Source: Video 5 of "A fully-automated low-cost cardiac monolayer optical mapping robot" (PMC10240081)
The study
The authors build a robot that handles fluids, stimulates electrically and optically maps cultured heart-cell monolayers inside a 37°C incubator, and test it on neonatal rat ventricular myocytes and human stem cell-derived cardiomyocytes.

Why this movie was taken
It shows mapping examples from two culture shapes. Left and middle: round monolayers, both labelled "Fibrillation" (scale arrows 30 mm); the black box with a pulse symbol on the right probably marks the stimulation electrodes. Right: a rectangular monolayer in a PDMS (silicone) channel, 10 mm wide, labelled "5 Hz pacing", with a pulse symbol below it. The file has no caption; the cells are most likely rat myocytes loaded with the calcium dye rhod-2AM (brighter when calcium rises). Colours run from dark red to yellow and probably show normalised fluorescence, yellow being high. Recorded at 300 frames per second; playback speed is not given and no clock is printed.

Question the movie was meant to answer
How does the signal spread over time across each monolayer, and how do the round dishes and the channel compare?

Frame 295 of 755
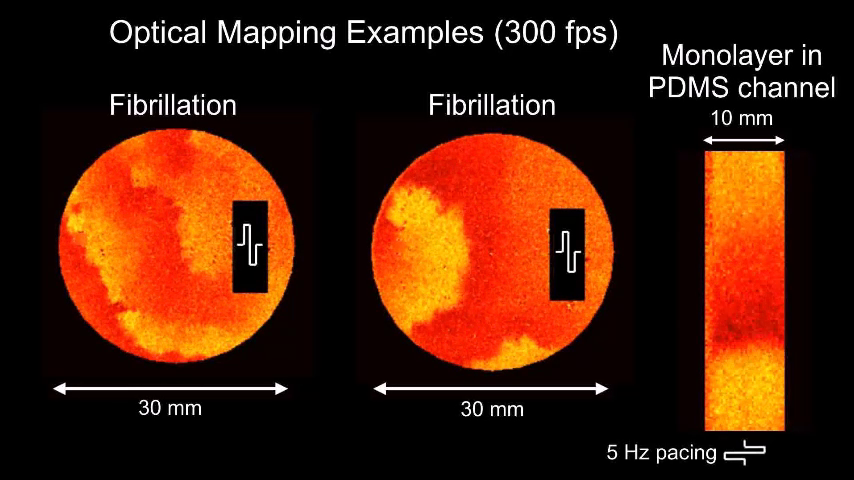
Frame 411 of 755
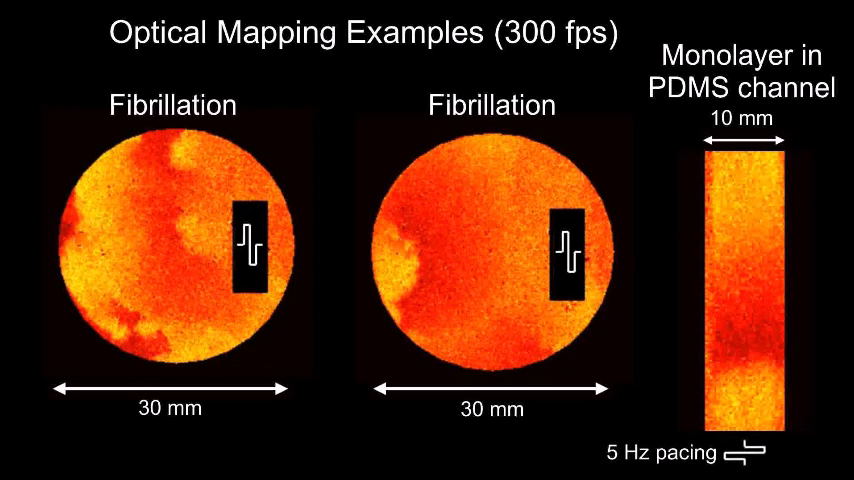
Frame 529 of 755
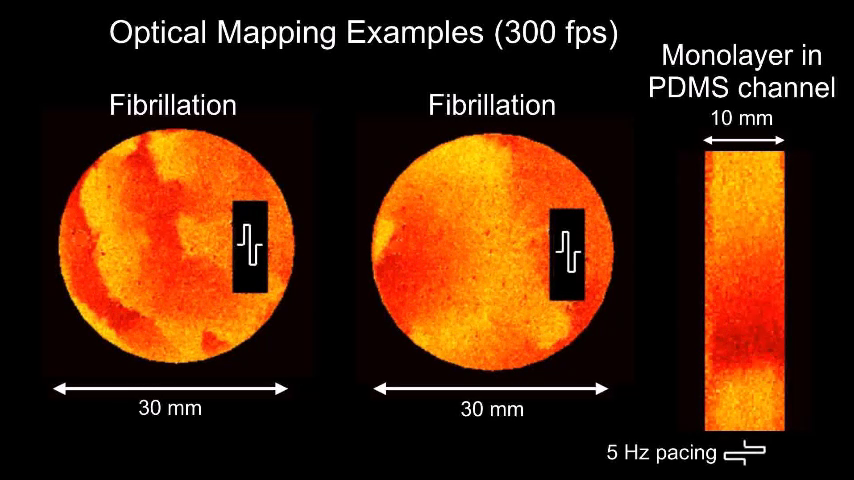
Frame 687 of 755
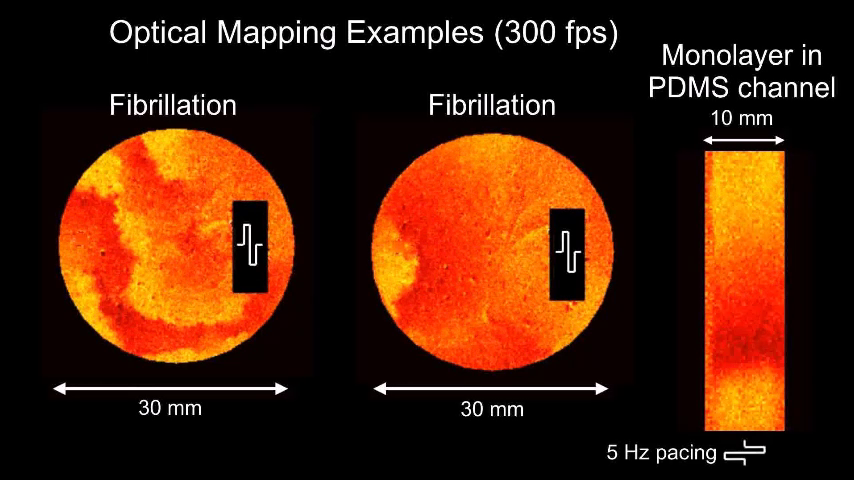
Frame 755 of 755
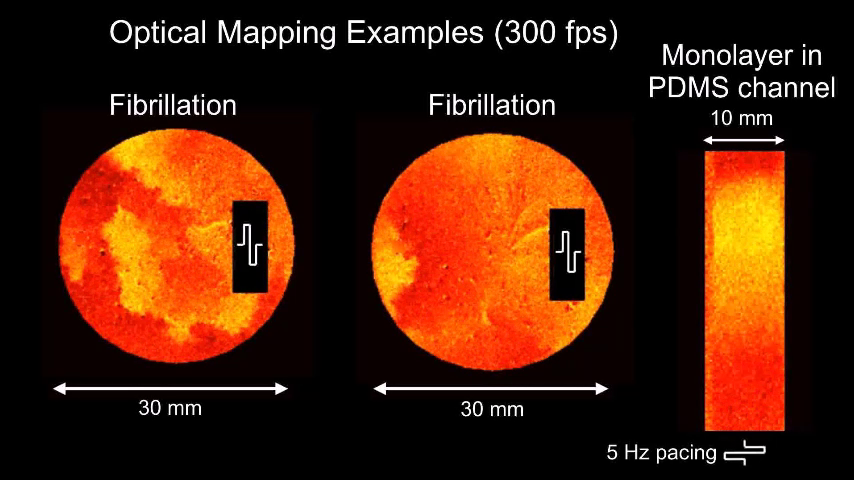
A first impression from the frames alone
Two rhythms of different rate coexist in one connected sheet without the faster capturing the slower. The upper rim repeats about every 53 frames and the electrode side about every 57-60. Their order reverses during the movie, and late frames (647, 711, 755) show them as separate patches. In well-coupled heart tissue the fastest source normally overdrives slower ones, so more than 500 frames of drift needs an explanation. A hidden line of functional or fixed block may protect the slower circuit, or the tissue between them may conduct only every so often. The two fronts merge farther out (687), so they are isolated only near their origins.

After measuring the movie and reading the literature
Two beating rates in one heart-cell sheet
In one fibrillating dish of heart cells, the top beats about 12% faster than the tissue beside the electrodes for nearly four seconds without taking it over; two separate wave sources are the likeliest reason, but what keeps them apart was not shown.

First, what could not be settled. A simulated dropped-beat control and a conduction map along the whole edge were not run, the tissue under the electrodes is masked, and the movie holds only about 1.4 relative cycles. The cause of the separation is therefore untested.

The observation itself holds, in one dish. Over 14 beats the upper rim repeats every 53.0 frames; over 13 beats the tissue below the electrodes repeats every 59.7, and tissue to their left every 58.5. A rate map shows territories with a sharp edge, about 3 mm wide along one line. Slow beats slide through the fast cycle, so the order of the two patches reverses. Of four unpaced re-entrant or fibrillating dishes mapped the same way, only this one shows separate rates. It is not a clean two-rate dish: the lower-left margin is slower and irregular, and late in the movie the slow territory itself divides into about 57 and 60 frames.

Two sources remain the likeliest reading. If the slow tissue merely missed occasional fast beats, a long pause should follow each miss; below the electrodes none of 12 intervals exceeds 61 frames. Such pauses do exist at the meeting line, so graded conduction is not excluded. A drifting single rotor fits poorly, because delays inside the fast territory stay fixed.

Whether the slow source circles is open. Early beats run in order through a full cycle around the electrode edge, but later the sequence outlasts one cycle, and only 4 of 8 loops gave the expected winding.

The first reader's hidden line of block is only weakly supported. One clear delay step exists, but it lies inside the fast territory, and speed at the rate edge is not clearly lower than elsewhere. Near the origins the meeting line is nearly fixed, whereas equal-speed fronts at 4-5 cm/s should have shifted it by about 60 pixels (inference). On the open left side one or two late beats per line suggest an advance of about 30-50 pixels, but the final beats do not confirm it. So absence of capture is seen near the sources for under four seconds; capture further out is possible.

The paper does not discuss this. Several rate territories in poorly coupled rat heart are known, and monolayers rich in myofibroblasts show complex re-entry. What is left is a single beat-by-beat example in a flat culture.

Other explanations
1. One fast source with intermittent or graded (about 9:8) conduction into the slow region, ~18%. For: ratio 1.125; dropped beats do occur at the meeting line (79 frames at (175,205), 90 at (205,205); 81 at (130,181)) and pauses of 102 at the lower margin; slow intervals vary mildly with phase and the late (220,240) region speeds up. Against: no long pause deep in the slow region, 0 of 12. Only ~1.4 relative cycles, so not excluded.
2. One drifting rotor (Doppler), ~4%. Against: fixed delays in the fast territory.
3. Display, splice or weak-signal artefact, ~3%. Against: rates hold where signal is strong; middle dish in the same file is uniform.
4. Slow region electrically paced, ~3%. Against: not at the channel's 39.6 frames; intervals wander 57-61; paper calls fibrillation spontaneous.
5. More than two sources, ~7%: the slow region splits late.
Within the two-source reading, the slow source may be focal, for instance injury at the electrodes, instead of re-entrant; not distinguishable with the mask.

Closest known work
Nearest: PMC7983010 (opened by keyword): rat-heart ventricular fibrillation shows several dominant frequencies that merge to one when gap-junction coupling is raised. Same: several rate territories in one tissue. Differs: whole heart, voltage. Left as new: only a beat-by-beat example in a flat rat culture.
PMC3564921 (opened by keyword): rat monolayers with myofibroblasts, dominant-frequency and phase maps, more complex re-entry; no two stable sources in the passages read.
PMC4452796 (opened by keyword): spontaneous re-entry in a rat monolayer, period 255 ms, local slow conduction; one circuit.
PMC4917258 and PMC3465829: opened by keyword, not close.
From memory, unopened leads: theory of coexisting spirals with independent frequencies in heterogeneous media; monolayers with regional channel expression.

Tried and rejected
A single rotor in the fast region near (237,178): winding 0 at radii 14 and 18 px. Winding around the whole electrode box (+1 in three windows) is withdrawn: 50 of 72 ring points were visible, the windows are too short to separate the rates, and the ring crosses the fast right rim. The delay step at x=175 is withdrawn as proof of a barrier because it lies inside the fast territory. An automatic singularity scan crashed and was replaced by Hilbert phase. Fronts that look continuous when in phase say nothing about the boundary. Not run because the call limit was reached: a simulated 9:8 conduction control, a conduction map along the whole edge, and an extended left-arm boundary track. Cannot be run here: raw signal under the mask, longer recording, voltage, staining. Ten searches found no exact match.

